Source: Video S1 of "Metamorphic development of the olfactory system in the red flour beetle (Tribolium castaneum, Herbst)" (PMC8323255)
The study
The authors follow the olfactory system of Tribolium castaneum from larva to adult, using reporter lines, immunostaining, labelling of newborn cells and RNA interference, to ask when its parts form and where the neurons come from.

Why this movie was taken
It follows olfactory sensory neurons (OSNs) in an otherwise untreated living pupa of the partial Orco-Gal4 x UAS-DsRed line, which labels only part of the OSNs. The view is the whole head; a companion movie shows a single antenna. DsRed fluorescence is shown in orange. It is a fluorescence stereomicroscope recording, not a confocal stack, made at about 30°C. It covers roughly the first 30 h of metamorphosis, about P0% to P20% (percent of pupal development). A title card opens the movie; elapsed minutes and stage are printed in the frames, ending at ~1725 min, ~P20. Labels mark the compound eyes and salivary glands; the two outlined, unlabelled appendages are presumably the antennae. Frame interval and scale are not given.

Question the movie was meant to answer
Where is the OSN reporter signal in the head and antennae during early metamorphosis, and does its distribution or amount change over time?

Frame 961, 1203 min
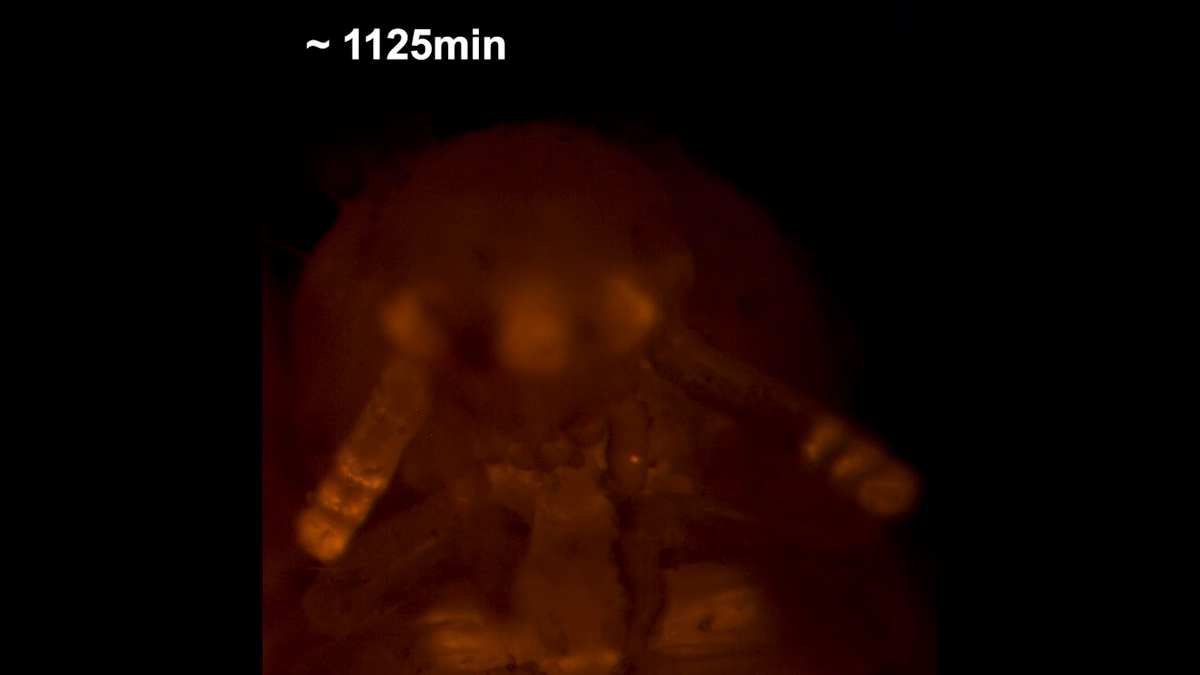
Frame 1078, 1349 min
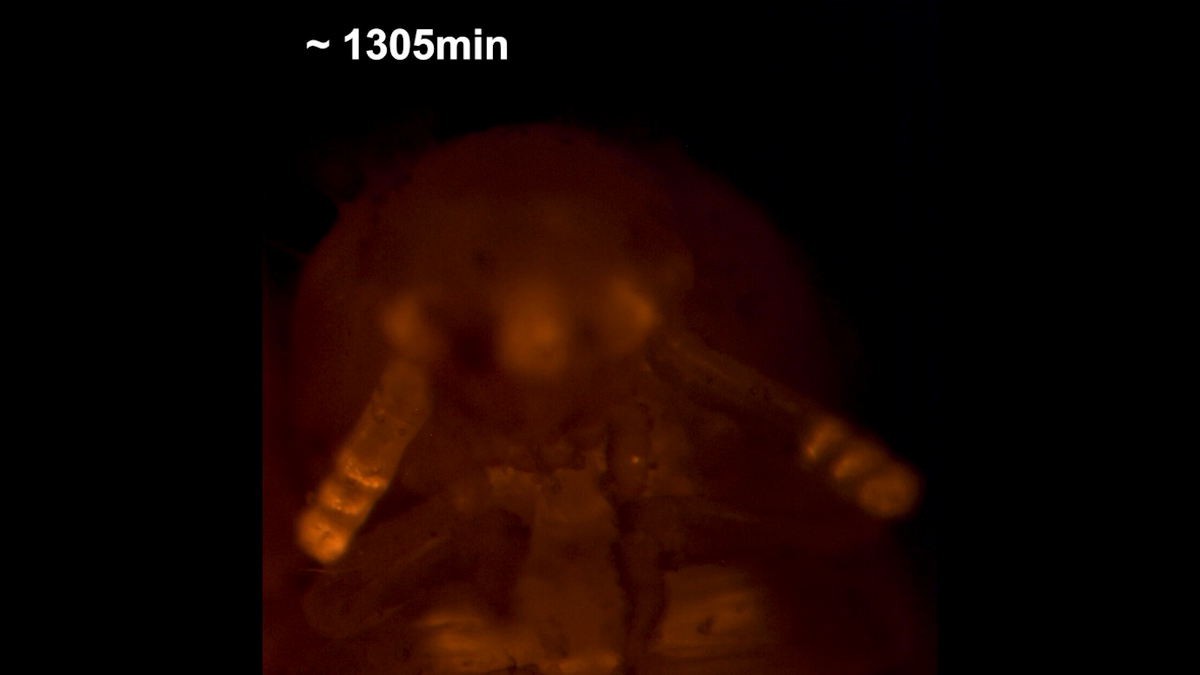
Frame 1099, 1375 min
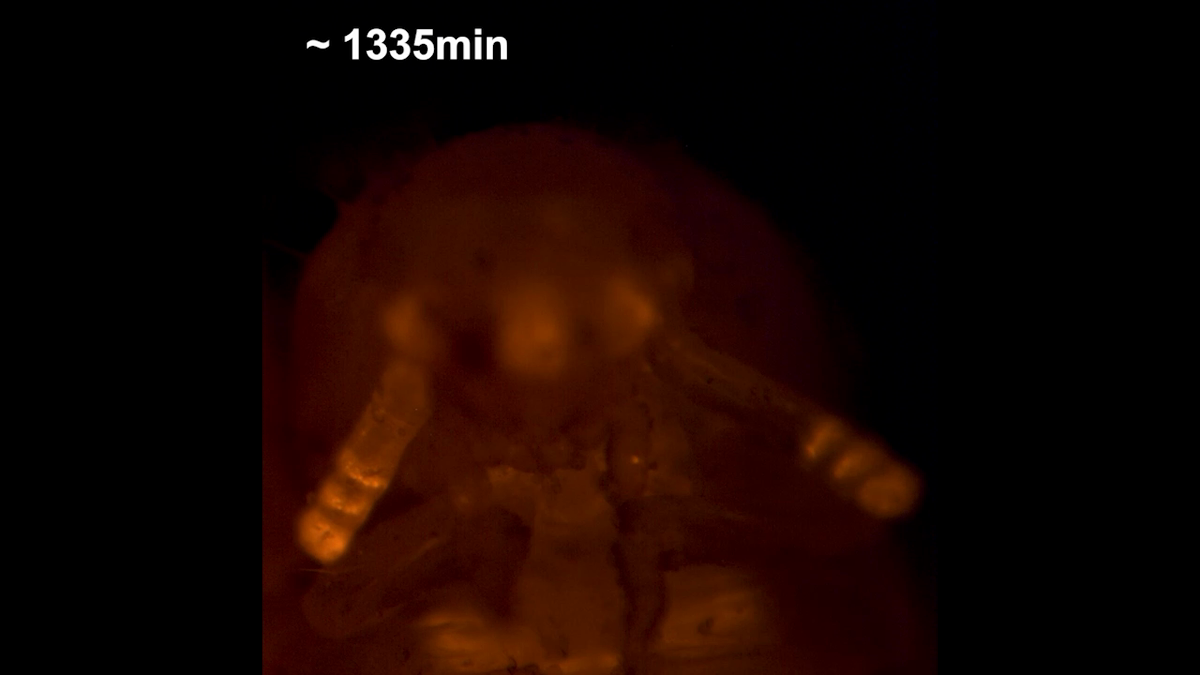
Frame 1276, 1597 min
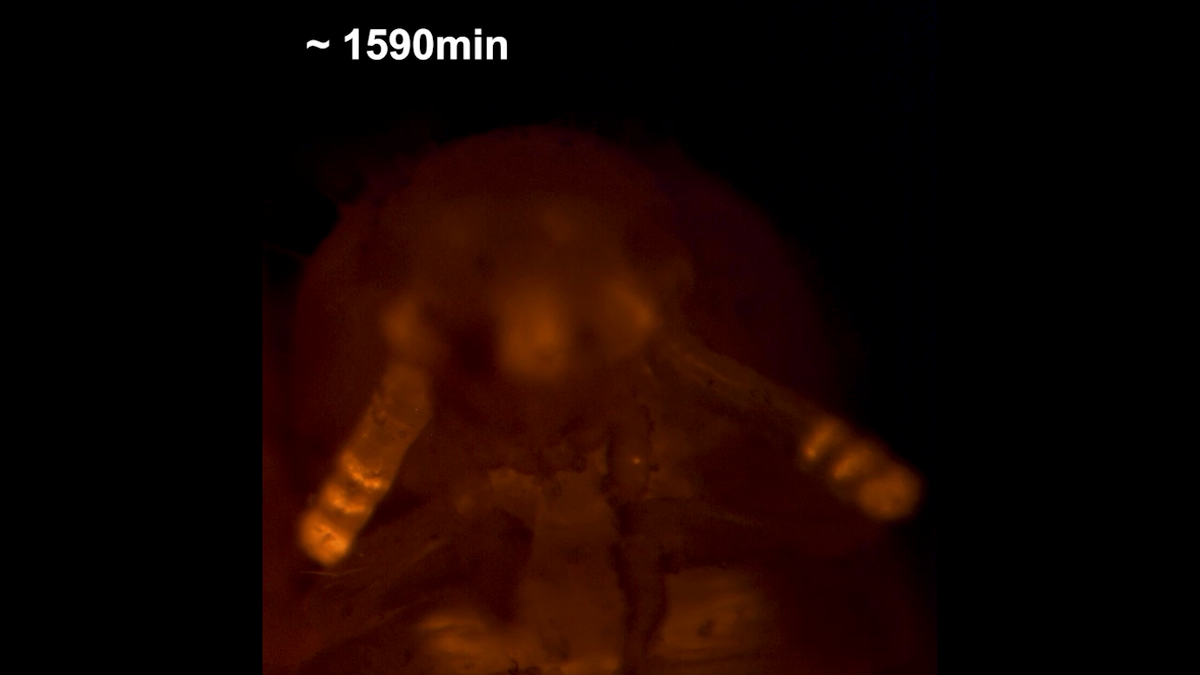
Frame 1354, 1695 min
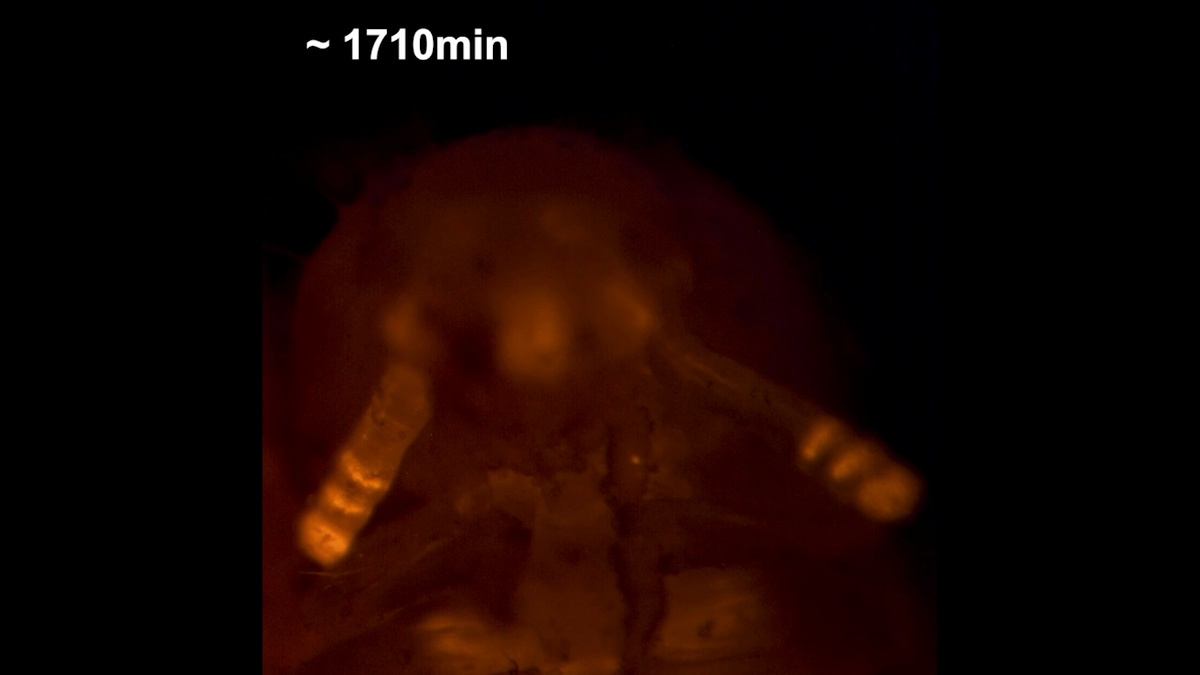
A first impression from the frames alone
Paired signal emerges in the brain region as the antennal clubs brighten. Seen: two faint paired patches, absent at P0, become noticeable at about P13 and are plain by P18 to P20. Over the same hours the eyes fade and the glands roughly hold. The patch on the side of the less-focused antenna is brighter, and late on one looks uneven, as if made of smaller parts. The authors' labels do not name them. Known: antennal OSNs of this line project to the antennal lobe of the same side. Inference: DsRed-filled OSN terminals are building up in the developing antennal lobes, so wiring may be readable in an intact pupa under a stereomicroscope. Driver-positive brain cells, eye-marker-positive brain tissue, or the brain rising toward the surface could look the same.

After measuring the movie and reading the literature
Paired glow appears inside living beetle pupa's head
In one living flour-beetle pupa, two glowing spots, most likely the brain's first smell centres, appear behind the eyes after the smell organs on the antennae brighten, but no control shows that the glow comes from smell neurons.

No control in this movie set shows where the signal comes from: there is one pupa, one head view, no reporter-only sibling, no antenna removal and no co-stain. What follows is a confirmed sighting and an inferred cause.

The sighting is firm. After registering the head, subtracting early from late frames leaves a mirror pair of commas: a core behind each eye level and a tail sweeping to the inner edge of that eye. Both cores, 2 of 2, rise over midline tissue, by 15.1 and 9.9 grey levels (22 and 12 baseline SDs). At 40 other positions in the head dome the largest rise was 5.1, and the top two lie beside the tails. Midline, pronotum and thorax stay level or fall, and the cores do not move. A refocus near 1320 min adds to the rise, but contrast climbs before and after it.

The likely cause is reporter in smell-neuron axons and endings in the two antennal lobes, about 70%. This driver's known brain targets are those lobes and the neighbouring lobus glomerulatus; axons are in the lobe already at pupation; the authors sketch more by P20; and adult lobes of this line were found by their DsRed under a stereomicroscope once head and pronotum were opened. Both cores reach half their rise after the clubs: 1289 and 1303 min against 1152-1221.

Several measurements do not help that reading. The order club, shaft, core holds on only 1 of 2 sides: the left shaft reaches half-rise at 1116-1121 min, before its club. No front moves inward; the cores pass 3 SD before the tails on both sides, and half-rise times disagree between sides. Moment-to-moment correlation with the clubs is no better than with unrelated tissue.

The main rival is the 3xP3-eYFP marker carried by the reporter construct, which might label brain tissue and leak into the red image. The eyes fade as the patches grow, but restored eye pigment could explain that. Local clearing of overlying tissue is the next rival.

Brightening is not wiring: arrival of new axons and filling of old ones look the same. The source paper knew axons were in the lobe from P0, but neither names nor times this signal in the intact pupa. What is left as new is small: a live view and a time course in one animal. Reporter-only siblings in this view, and removing one antenna at P0, would decide it.

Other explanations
1. 3xP3-eYFP marker in brain tissue leaking through the red filter (~13%). For: UAS-DsRed carries 3xP3-eYFP; 3xP3 marks glia in other insects (abstracts); the tails end at the eyes. Against: eye signal falls as patches rise (r about -0.9), but restored eye pigment could cause that fall (quenching reported), so this is weak. Not testable in a pseudo-coloured movie.
2. Brain rising, local clearing of overlying tissue, or refocus unmasking constant signal (~10%). For: the refocus near 1320 min, and peaks grow more than area. Against: rise before and after it, 0 of 40 other dome positions rise as much, rim and dark-spot sharpness barely change, cores fixed. Local clearing is not excluded.
3. Palpal OSN terminals in the LG or gnathal olfactory center (~4%). LG is medioventral to the AL and may add to the core; GOC is unpaired and midline; only 10-20% of palpal Orco cells are labelled.
4. Driver- or leak-positive brain cells (~3%). Leak was shown absent only for antennae and palps; pupal brain cells were not described in the passages read.
5. Display gain, scattered club light or compression: rejected by the 40 control positions and stable midline.

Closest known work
Nearest: PMC8323255 (opened), same line and stages; OSN axons in the AL from P0 and a sketch of growth by P20, from dissected fixed brains. Left as new: only that a paired in-head signal is visible in one intact pupa, with its timing (~P12-14 onward).
PMC5067906 (opened): same line; labelled AL glomeruli, palpal axons to GOC/LG, and the DsRed AL found under a stereomicroscope. Differs: adult, head opened, no development.
PMC10043995 (opened, passages): rendering of AL, LG, GOC in this line; adult, no time course.
PMC10997553 (opened, passages): X-ray micro-CT of the Tribolium pupal brain in place; no OSN label.
PMC13733831 (opened, abstract only available): live calcium imaging of developing OSNs in translucent ant pupae; live pupal OSN imaging is not itself new.

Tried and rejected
Display gain or drift as cause: rejected (0 of 40 control positions rise as much; registration). Refocus as sole cause: rejected, but it contributes. Patch migration: not found. Colour to separate YFP from DsRed: not possible. Detrended correlation with clubs: not diagnostic. Club-shaft-core order as a general rule: dropped, 1 of 2 sides. Axon front along the tail: not supported. A first left ROI at x478 was misplaced; corrected to x460. About 44% of consecutive saved frames are repeats; a check SDs include them, checks do not. Bootstrap intervals of a check cover within-movie noise only, not differences between animals.

